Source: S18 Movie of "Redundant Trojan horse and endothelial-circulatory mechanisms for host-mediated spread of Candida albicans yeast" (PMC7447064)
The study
The authors inject the fungus C. albicans into the yolk sac of transparent zebrafish larvae at about 32 h post fertilization, image fungi and host cells in the living, anaesthetised fish, and test what phagocytes and blood flow do in fungal spread. Most experiments use a yeast-locked strain.

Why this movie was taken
It belongs to the experiments with a wild-type strain (Caf2-iRFP), which can form both yeast and filaments; infected larvae were kept at 21°C. Larvae are Tg(mpeg:GAL4/UAS:nfsb-mCherry)/Tg(mpx:EGFP): macrophages red, neutrophils green. The far-red fungus is presumably the cyan channel. Top: fluorescence; bottom: the same view over transmitted light. Confocal, filmed between 32 and 40 h post infection; the printed clock runs from 50 s to 8 h 45 min over 226 frames (about 2.3 min apart). Scale bar length not given. The caption does not say whether this larva received liposomes.

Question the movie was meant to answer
How do macrophages, neutrophils and wild-type C. albicans behave relative to one another at the infection site over time?

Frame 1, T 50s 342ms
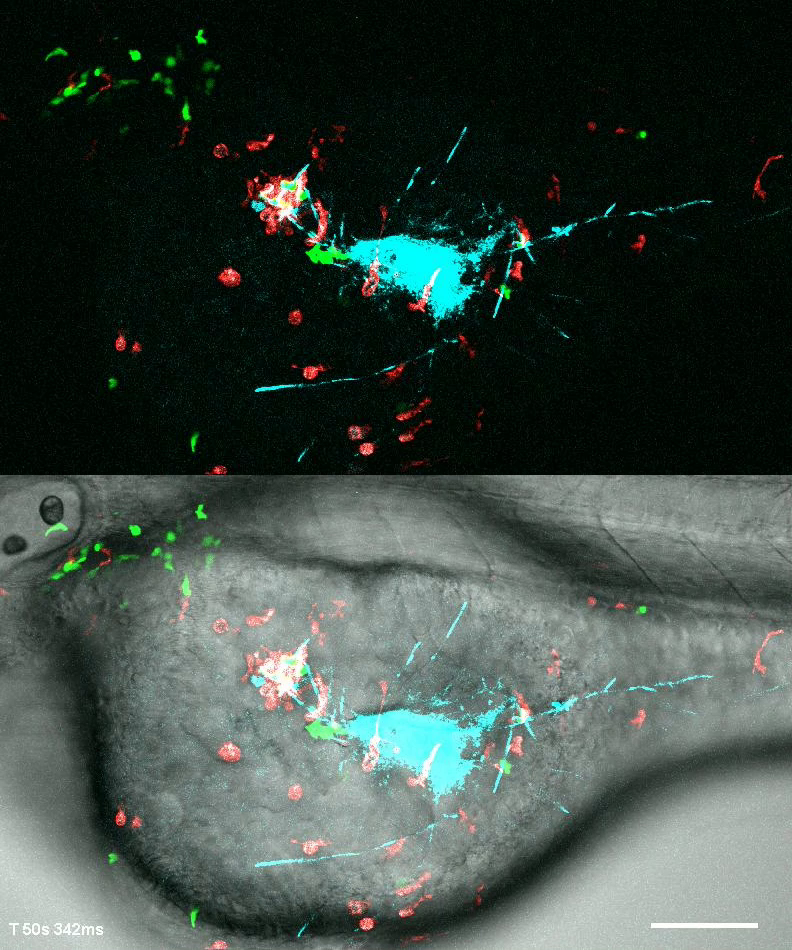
The system is a fungal colony in the yolk sac of a living larva, met by the two main innate phagocytes. Yolk is a nutrient store without cells of its own inside, enclosed by a thin syncytial layer; macrophages and neutrophils normally move over it, beneath the skin. Wild-type Candida can switch from budding yeast to hyphae, which grow at their tips and can become too long for one phagocyte to engulf. The movie asks which host cells reach the fungus, whether they stay, and whether they restrain it.

At about 32 h after infection, the fungus is already established and filamentous: a dense iRFP-bright mass sits mid-yolk, and long hyphae radiate from it, one toward the yolk extension and another toward the ventral anterior yolk. Macrophages have gathered most heavily at the anterior edge, where a tight cluster surrounds several filaments; others, elongated or rounded, lie along hyphae or scattered over the yolk. Neutrophils are fewer here, with one bright patch, probably several cells, between that cluster and the mass. Many more remain behind and below the ear, so recruitment looks partial. The main mass has few phagocytes over it, perhaps because it lies deeper within the yolk; overlap in this view cannot prove contact or engulfment.

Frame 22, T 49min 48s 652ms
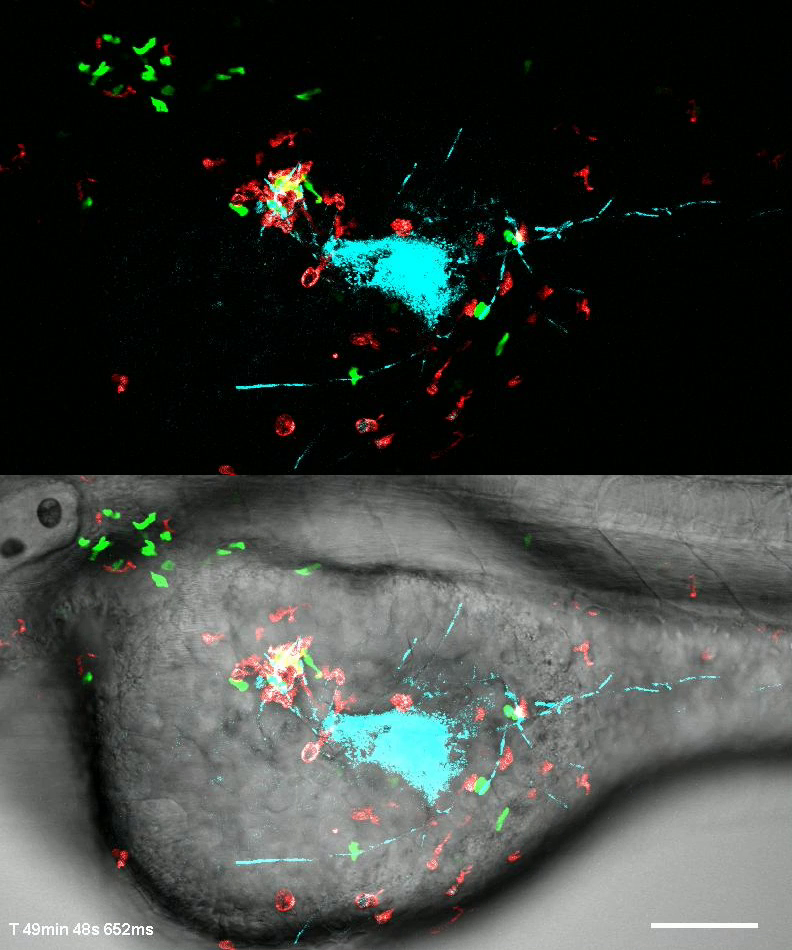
Over these 49 minutes the macrophages mostly hold their sites while the neutrophils redistribute quickly. The anterior macrophage cluster stays on its filaments, and neutrophils gather in and around it. The neutrophil patch by the mass broke into separate moving cells within about 10 minutes, supporting the idea that it was several cells. The most direct attack is on a long filament hanging from the posterior branches: macrophages lay along it from about 20 minutes, and at about 47 minutes a neutrophil clamped onto its free end, where it remains.

Not every macrophage stops at fungus: one rounded cell crept steadily ventrally, past the tip of the ventral hypha, without settling there. Another stretched a long process from the anterior corner of the mass, then shortened into a ring-like cell with a dark interior, probably a large vacuole. The macrophages lying over the mass moved off, leaving one rounded at its dorsal edge.

The fungus is not visibly cleared, and the ventral hypha is growing. Its tip advanced by nearly two neutrophil widths while the older stretches behind it stayed almost still, so the small anterior shift of the mass does not explain it.

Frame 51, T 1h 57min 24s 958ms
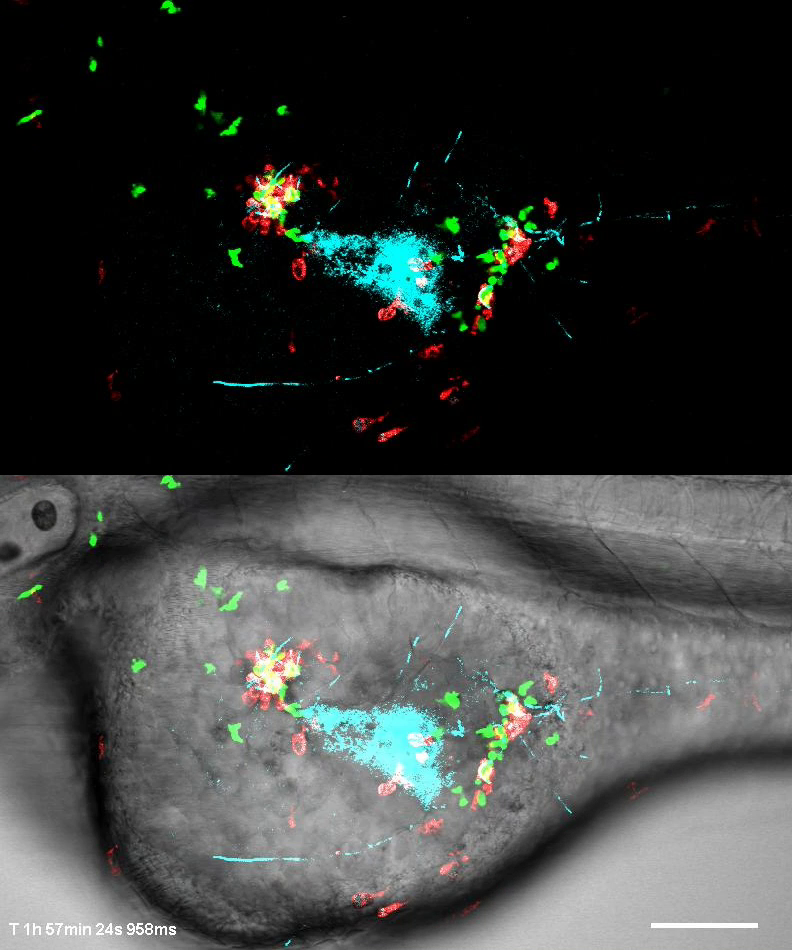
The neutrophil response is now concentrating in a second focus. The group behind the ear thinned as neutrophils spread over the anterior yolk. They crowded the anterior macrophage cluster most heavily around 1 h 13 to 1 h 34, then became fewer there. Between about 1 h 45 and now they gathered quickly along the posterior branches, where macrophages were already in place.

That site already held a committed neutrophil. The cell that seized the free end of the posterior filament kept its grip: a gap opened behind the held end by about 54 minutes, the stretch above it was lost from view under a macrophage by about 1 h 35, and the held piece now curves around the cell. This looks like breakage and bending of a hypha, and such an arrested neutrophil may have helped call in the rest, as pioneer cells do in zebrafish wounds (PMC8298094), though no signal is imaged.

The anterior macrophages have pulled in their processes into a compact, rounded cluster, still around filaments. Others now overlap the main mass, first visibly near 1 h 13. Its iRFP is patchier, but killing, displacement by host cells and changed depth all remain possible. The uncrowded ventral hypha kept extending, by roughly two more neutrophil widths.

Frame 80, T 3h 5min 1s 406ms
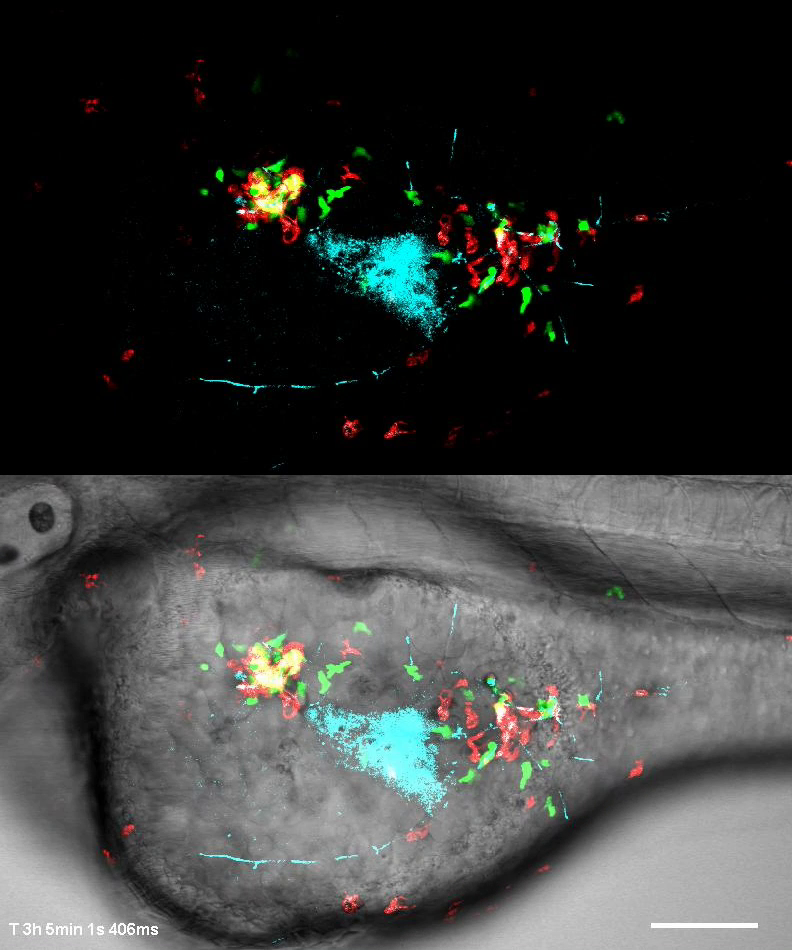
The two phagocyte responses now diverge. Along the posterior branches the neutrophil swarm was transient: it stayed dense until about 2 h 20, spread from about 2 h 30, and is sparser now. Macrophages there have become more numerous and elongated among the filaments, probably including some that left the mass's posterior side. The neutrophil gripping the broken filament end did not leave with the swarm. Other cells partly hid it from about 2 h 35 to 2 h 53, and what is probably the same cell, still with a small round EGFP body beside it, now has the iRFP within its own outline. The fungus there was therefore held and compacted, perhaps engulfed, and not simply lost.

At the anterior cluster, neutrophil and macrophage signals overlap increasingly. Tight packing or macrophage uptake of dying neutrophils are both possible. The ring-like macrophage moved up and joined this cluster. Few neutrophils remain behind the ear, so fewer are in view to resupply either focus.

The main mass keeps its outline after most overlapping macrophages withdrew, arguing against substantial clearance during their visit. The ventral hypha, still largely unattended, advanced its tip more slowly than before and bears a short side spur, seen from about 2 h 40.

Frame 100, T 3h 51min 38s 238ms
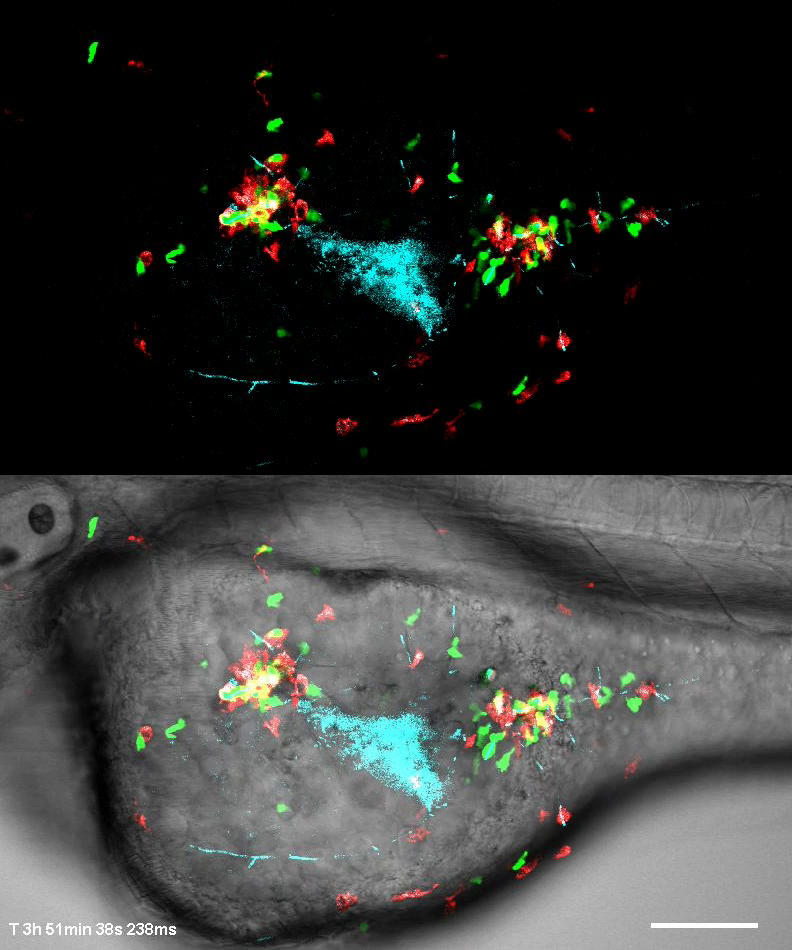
Neutrophils have renewed their attack on the posterior branches, so their earlier dispersal was a lull. Macrophages there first drew together into a compact cluster by about 3 h 12. Neutrophils then packed around it from about 3 h 28 and still surround it, an order that again suggests local recruitment signals. EGFP area in view rises with this regrouping, so cells are probably arriving as well as rearranging. At the cluster's ventral edge, the neutrophil that took the filament end about three hours ago still holds its iRFP signal, now as a compact body that is probably engulfed fungus. Both phagocytes now also sit along the hypha entering the yolk extension.

Nearby, a macrophage has stayed on the end of a short ventral-posterior filament since about 3 h 21, consistent with gripping a hypha too long to swallow easily. The anterior cluster loosened, and EGFP signal now sheathes a filament at its edge, perhaps neutrophils spread along it.

Neutrophils crossed the main mass around 3 h 28 without settling, and it persists. The ventral hypha's tip has moved farther from its side spur, so growth there does not depend on drift.

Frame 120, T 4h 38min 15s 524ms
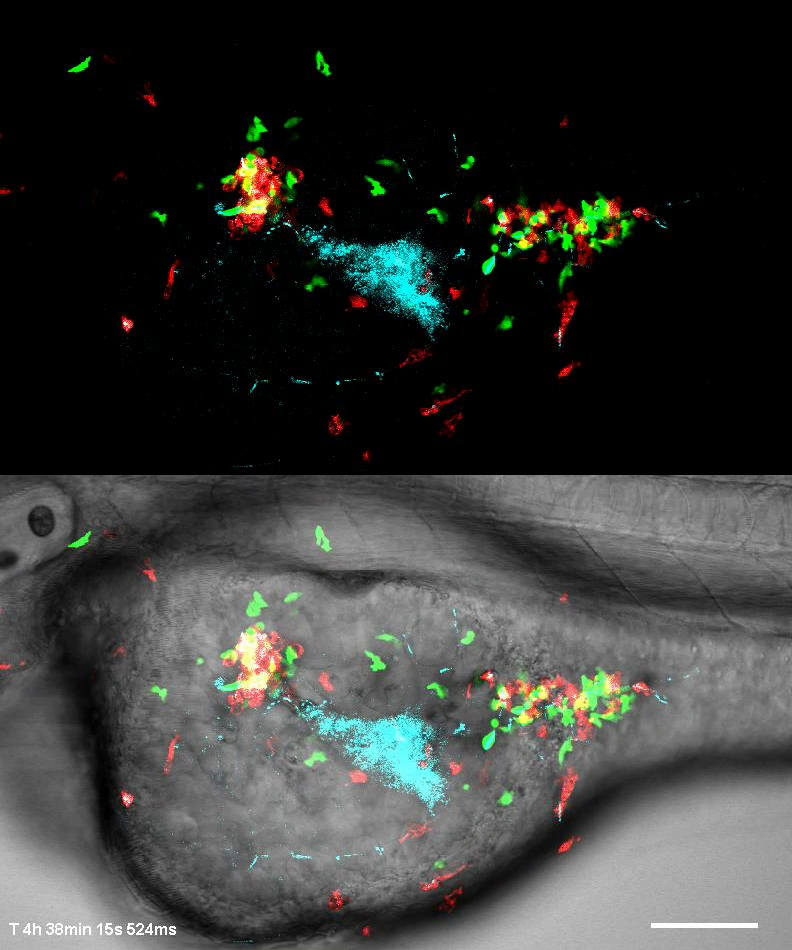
The neutrophils went through another cycle of dispersal and regrouping, and their focus has moved along the fungus toward the yolk extension. They loosened from the posterior cluster by about 3 h 58 and were spread over the yolk at 4 h 07, several along the main mass's ventral edge. They packed onto the posterior cluster again near 4 h 21, spread ventrally by 4 h 31, and now crowd farther back along the hypha, mixed with macrophages. Shifting local signals probably drive these rounds.

Some cells stay put: the neutrophil holding iRFP signal has barely moved, and the macrophage on the ventral-posterior filament has stretched along it. The anterior macrophages spread around 4 h 07, then compacted onto a filament that had projected dorsally. That filament was straight at 4 h 33 and is now sharply kinked within their signal, which fits the hyphal folding by macrophages seen in other work (PMC8053999), although a neutrophil overlaps it too.

The main mass persists, with a few macrophages back over or beside it. The ventral hypha's anterior end dimmed from about 4 h and is now lost from view without phagocytes massing on it. Its tip could still be traced moving forward while it faded, so a depth change is likelier than killing.

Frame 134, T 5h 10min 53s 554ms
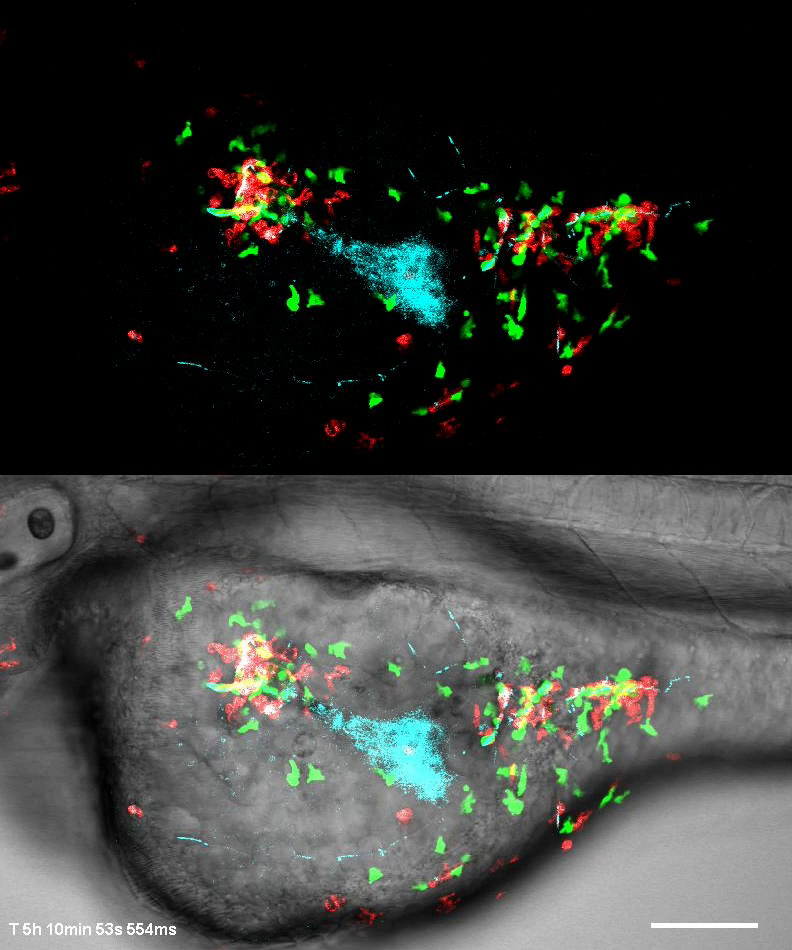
A large new arrival of neutrophils now accompanies another dispersal at the posterior focus. EGFP area in view rose by roughly half in half an hour, so the response is growing as well as rearranging. By about 4 h 42 the phagocytes were separating into two groups, with neutrophils packed tightly along the hypha entering the yolk extension. That packing loosened from about 4 h 59, and neutrophils now spread ventrally, leaving elongated macrophages lined up on it. One neutrophil approached from the yolk extension, so recruits may come partly from the tail side.

The anterior macrophages, compact until about 4 h 50, have spread out processes. The kinked dorsal filament has kept changing shape among them, from a right angle to hooks and arcs, as if phagocytes were bending it, yet its iRFP persists. The ventral-posterior filament was almost bare near 4 h 50 before phagocytes returned, so a macrophage's grip there did not destroy it. The neutrophil holding iRFP signal remains in place.

Phagocytes only briefly visited the main mass, which persists. An anterior segment of the ventral hypha came back into view from about 5 h, with its tip ahead of where it was last clear. That supports a depth change over killing and suggests it grew meanwhile.

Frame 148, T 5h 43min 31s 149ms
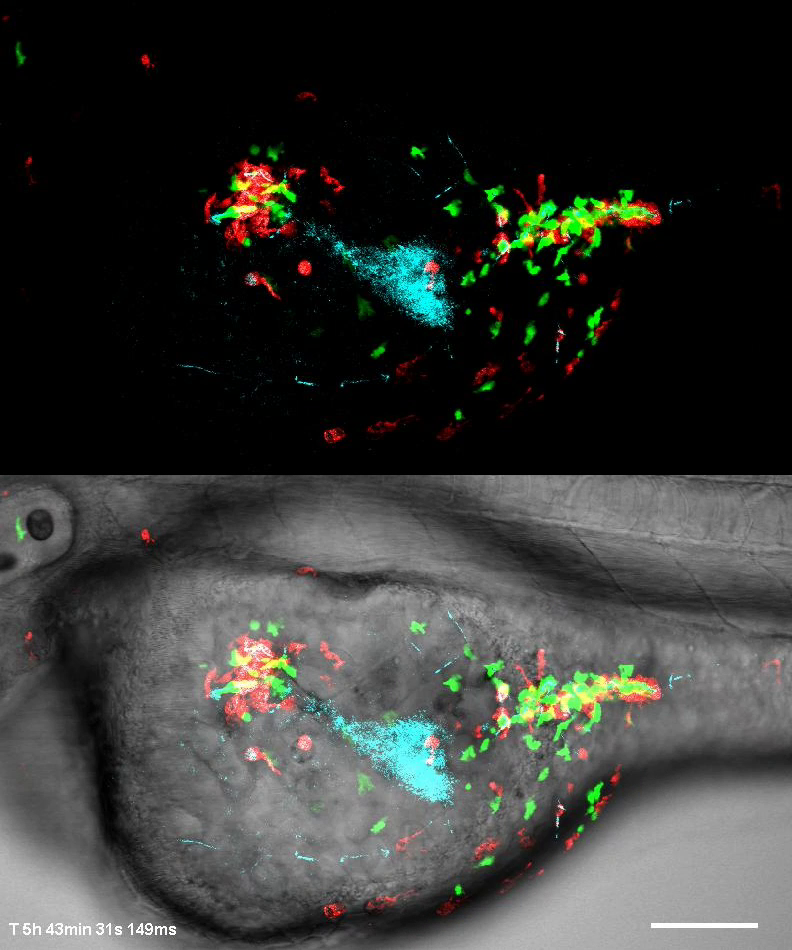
The neutrophils completed another round of spreading and regrouping, ending in their most continuous coat yet along the posterior hyphae. They were dispersed over the ventral-posterior yolk until about 5 h 38, with many more there than on the main mass. Within five minutes they had packed onto the macrophage-lined hypha, from the posterior branches to the yolk extension. Macrophages were again in place first, which fits locally renewed attraction, though the signal is unseen. The hypha's far end still projects bare beyond the last macrophage.

The neutrophil that had held iRFP signal for over four hours was overrun from about 5 h 20. Other neutrophils and macrophages closed over it, and a compact body with iRFP and EGFP now lies among macrophages at nearly the same place. This is probably that cell or its remains, so it may have died and been taken up, but death is not reported here. The anterior macrophages drew together again by about 5 h 27. Just ventral to them, a tailed macrophage now overlaps iRFP signal, possibly carrying engulfed fungus.

Macrophages visited the main mass around 5 h 27, and one rounded cell overlaps it now, without evident clearance. The ventral hypha persists, with no clear tip advance.

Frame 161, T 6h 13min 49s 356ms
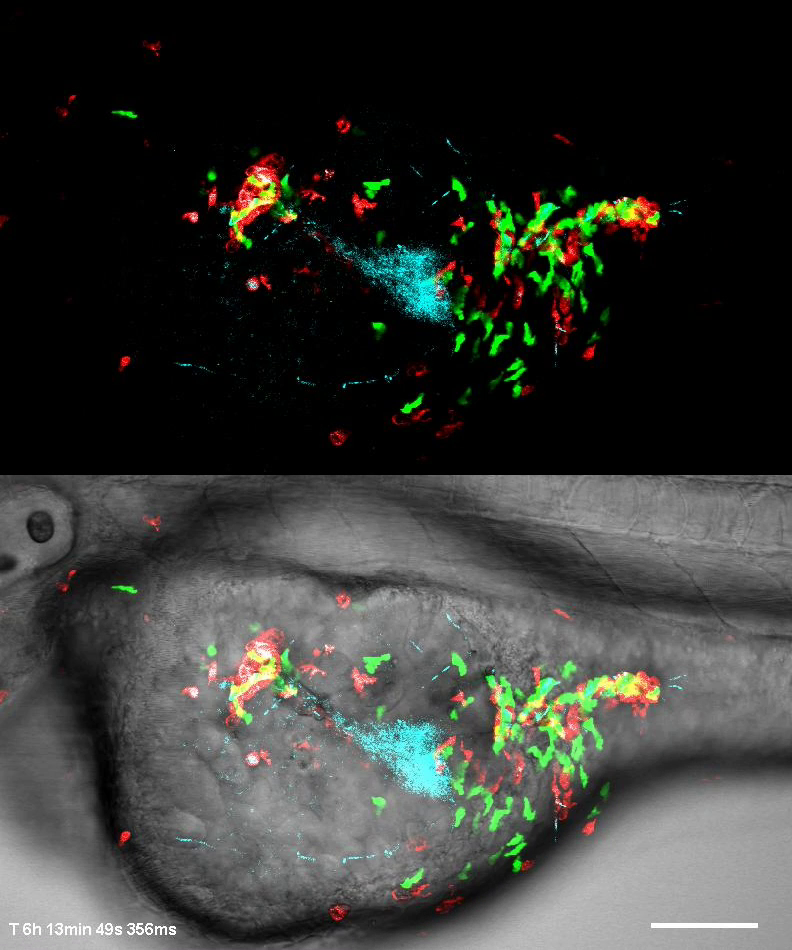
The neutrophils ran through another full round of packing and release, this time about half an hour long. They drew in from the ventral-posterior yolk until it was nearly empty of them at about 6 h 00, reaching their tightest packing on the macrophage-lined posterior hyphae. Around 5 h 55 part of that crowd closed as a dense ring over the place where the iRFP-holding neutrophil had been overrun, so that damaged cell or its fungus may have been one attractant. They then began to stream off ventrally by 6 h 04 and now fan out toward the ventral yolk edge. Release is uneven: a mixed phagocyte cap stays on the hypha at the yolk extension, whose bare end still shows the fork present since about 3 h. Macrophages also line up along the persistent ventral-posterior filament.

The anterior macrophages sent elongated cells along the strand toward the main mass around 6 h 00, then compacted. The cell ventral to them kept its iRFP signal while changing shape, strengthening the case for engulfed fungus. Passing macrophages crossed the main mass without clearing it, though its iRFP keeps fading, and the ventral hypha did not visibly advance.

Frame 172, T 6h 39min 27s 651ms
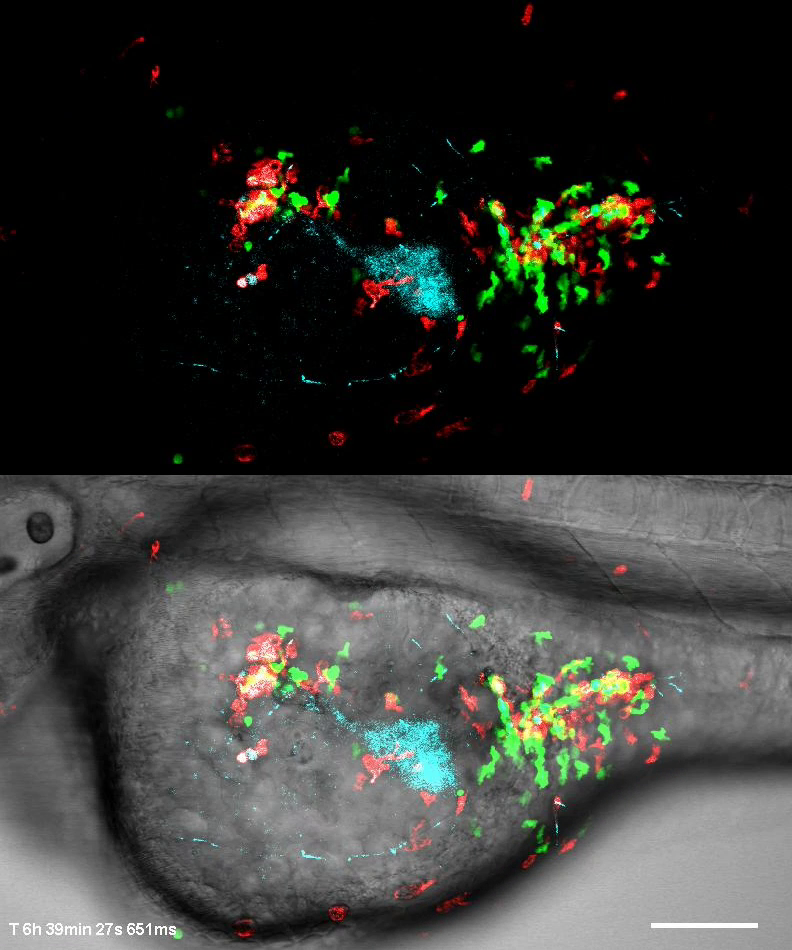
The neutrophils reversed their ventral dispersal and packed onto the posterior hyphae again, so the cycle continues. They were still fanned out to the ventral yolk edge at 6 h 23, then pulled dorsally and formed a dense group by 6 h 30. Release seems to be starting, with some now trailing ventrally. Macrophages remain beneath them, and the bare hyphal ends still project beyond. The ventral-posterior filament lost most of its phagocytes but persists with a macrophage at its dorsal end, so that crowding did not destroy it either.

At the anterior cluster, the EGFP-sheathed filament end that had projected for over two hours no longer sticks out after about 6 h 20, so phagocytes may have drawn it in. An iRFP-positive macrophage beside the cluster moved ventrally and now sits against the iRFP-bright body below it, probably carrying fungus. That body was only partly covered by a neighbouring macrophage near 6 h 28, so my earlier case for engulfment there is weaker.

Macrophages gathered at the main mass's ventral-anterior edge from 6 h 28, and one now stretches a branched process over it. The mass's anterior taper is fainter, but depth could explain that. The ventral hypha's tip did not visibly advance, but short side buds are enlarging on its older segments, so that fungus is still growing.

